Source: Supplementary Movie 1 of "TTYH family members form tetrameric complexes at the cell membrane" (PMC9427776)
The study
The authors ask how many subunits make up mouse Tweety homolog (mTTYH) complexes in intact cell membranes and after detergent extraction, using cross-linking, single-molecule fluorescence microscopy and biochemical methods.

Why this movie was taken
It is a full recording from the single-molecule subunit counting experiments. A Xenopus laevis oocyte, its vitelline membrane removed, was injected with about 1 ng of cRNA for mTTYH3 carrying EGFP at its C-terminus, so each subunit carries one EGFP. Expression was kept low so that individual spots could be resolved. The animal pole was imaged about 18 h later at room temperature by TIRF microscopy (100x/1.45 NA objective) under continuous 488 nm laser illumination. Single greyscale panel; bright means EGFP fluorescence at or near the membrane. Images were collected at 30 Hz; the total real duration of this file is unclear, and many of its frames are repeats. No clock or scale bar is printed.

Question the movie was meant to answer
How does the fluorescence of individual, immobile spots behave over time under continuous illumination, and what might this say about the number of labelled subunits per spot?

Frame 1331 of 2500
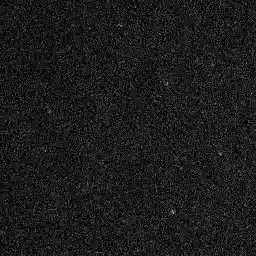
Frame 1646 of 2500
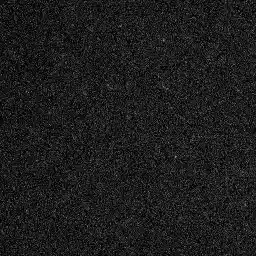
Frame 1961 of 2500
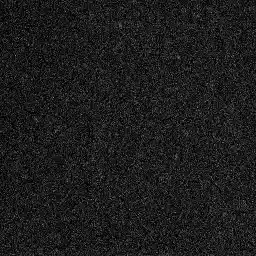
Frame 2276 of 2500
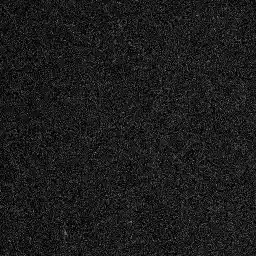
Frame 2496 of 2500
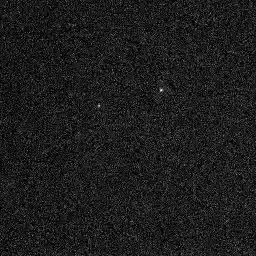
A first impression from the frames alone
Late mTTYH3-EGFP emitters recur in one small zone, several where no bright complex stood at frame 1. Long after most EGFP has bleached, light keeps appearing in this zone. Shown frames 1284, 1331, 1569, 1640-1646, 1711, 1783, 1854, 2068, 2139, 2210, 2353, 2424 and 2496 all have an emitter in or near it, while most of the field is dark. Relighting at the large left-of-centre site falls back on its original position, so stage drift does not explain the mismatches. Dark-state recovery predicts that late light maps onto frame-1 sites, and several of these do not. A local delivery site, a membrane corral holding a few mobile less-bleached complexes, or a patch lying closer to the glass would all concentrate late emission. Uneven illumination or chance is possible, and some sites may have held faint or dark EGFP at the start.

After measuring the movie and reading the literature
Late bright spots crowd one patch, weakly
In one recording of one frog egg cell, after most labelled TTYH3 had bleached, late spots switched on more often than expected in one small patch, but the excess leans on a few sites and the movie cannot tell new arrivals from blinking label or contaminants.

What would settle this is missing: there is no uninjected or fixed oocyte, no dark interval and no second movie. Everything below is one oocyte, and the cause is inferred.

What is seen. After most mTTYH3-EGFP has bleached, a patch right of upper centre keeps lighting up. The detector gave one false peak on inverted images. From frame 1284, 19 of 120 events with repeated detections fall in the patch, 3.0 expected if even. It had no excess early (7 of 256 sites, 6.3 expected) or in 701-1283 (7 of 259, 6.4 expected). A whole-field scan, which allows for choosing the patch afterwards, gives p=0.013 for repeated detections; 8 of the 18 brightest late sites lie there, p=0.002.

What speaks against it. With at least three detections the scan is p=0.064. Leaving out the three top sites gives p=0.024, 0.163, 0.202 and 0.026 depending on the event definition. In the second half two of three definitions are non-significant, and the densest disc for repeated detections is elsewhere; the patch holds 5 of 49 sites. So I call the excess partly confirmed. Two parts of the first reading also weaken: off-site late light is field-wide (15 of 19 sites inside, 164 of 201 outside), and so is reuse of the same points (49% inside, 36% outside). Frame 1286 shows nothing clear; 2424 and 2496 are one emitter.

Two sites behave strikingly. Dark at the start, they rise within one kept frame to about 60-65 units, above all 94 last bleaching steps of early spots (maximum 57; near the patch, median 24.6). One lasts 38 kept frames without a step; the other goes out within about two. That sits awkwardly with every simple account: too bright for a typical single EGFP, too steady for several.

A bright complex roaming in a corral would keep the patch's total light raised between stops; it returns to baseline. Drift is too small.

I rank arrival and stalling of a few less-bleached particles (32%) barely above EGFP returning from long dark states (30%), then contaminants (18%), chance and uneven rates (15%), and local excitation (5%).

The paper does not report it in the text passages, Fig. 2 or Supplementary Fig. 2 I examined. The nearest opened work is TRPM8-EGFP particles pausing in small domains, with channel delivery at Kv2.1 clusters and GFP photoswitching alongside. What might be new is only the late patch in a TTYH3 oocyte. Uninjected oocytes and inserted dark intervals would decide it.

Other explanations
1. Long dark-state or late-activated EGFP, including tags dark at frame 1 (about 30%). For: point reuse, inside (49%) and outside (36%) the zone; on/off steps; baseline light in gaps; off-site late light across the whole field (164 of 201 outside sites); the paper's p=0.7 leaves room for dark tags. Against: the two brightest plateaus exceed all 94 early last steps; no zone excess earlier.

2. Contaminant, autofluorescent particle or debris (about 18%). For: bright, long-lived, no internal bleaching step. Against: several points with different amplitudes. No uninjected control.

3. Chance, uneven event rates and post-hoc zone choice (about 15%). For: the non-significant subsets in a check, another densest spot in the second half. Against: full-set scan p=0.013 and amp >=11 p=0.002; amp >=11 still 6 of 16 and p=0.026 without the top sites.

4. Membrane settling on the glass or uneven illumination (about 5%). For: zone noise 3.89 against 3.75 in the right half; early last steps near the zone are brighter (24.6 against 17.8), so the local field may be somewhat stronger and help detection. Against: zone background does not rise between bursts.

Drift, repeated decoded frames and detector noise do not explain it.

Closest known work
Nearest opened: PMC2952625 (passages): TRPM8-EGFP particles in TIRF stop in 0.4-0.8 um corrals for 2-8 s. Same: EGFP channel particles stall near the membrane. Differs: F11 cells, visible motion, no preferred sites for vertical translocation reported. Left as new, if real: a late, patch-level excess of unusually bright emitters for TTYH3 in an oocyte (one movie).

PMC6380216 (passages): review; about 85% of Kv2.1 and Kv1.4 insertions at Kv2.1 cluster perimeters. Same: concentrated arrival. Differs: marked clusters, other proteins. Its primary paper PMC3408418 could not be opened.

PMC4169462 (passages): GFP photoswitching confounds FRAP; the main rival, but ensemble.

PMC10875188 (passages): reactivation after bleaching in step counting; software, no patch.

PMC4217495: search opening only.

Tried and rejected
Drift; duplicate frames (none among decoded frames); detector noise (1 negative peak); bright complex blurring inside a corral (zone light returns to baseline); one hopping emitter (two or more at once in 22 of 243 frames); off-site position as special to the zone (15 of 19 inside, 164 of 201 outside); point reuse as special to the zone (also 36% outside). Robustness by dropping top sites and by halves was mixed and is reported as such. Patch size in um not claimed: the Fig. 2d bar gives about 0.05 um per px, too fine for a PSF sigma of 1.15 px (inference).

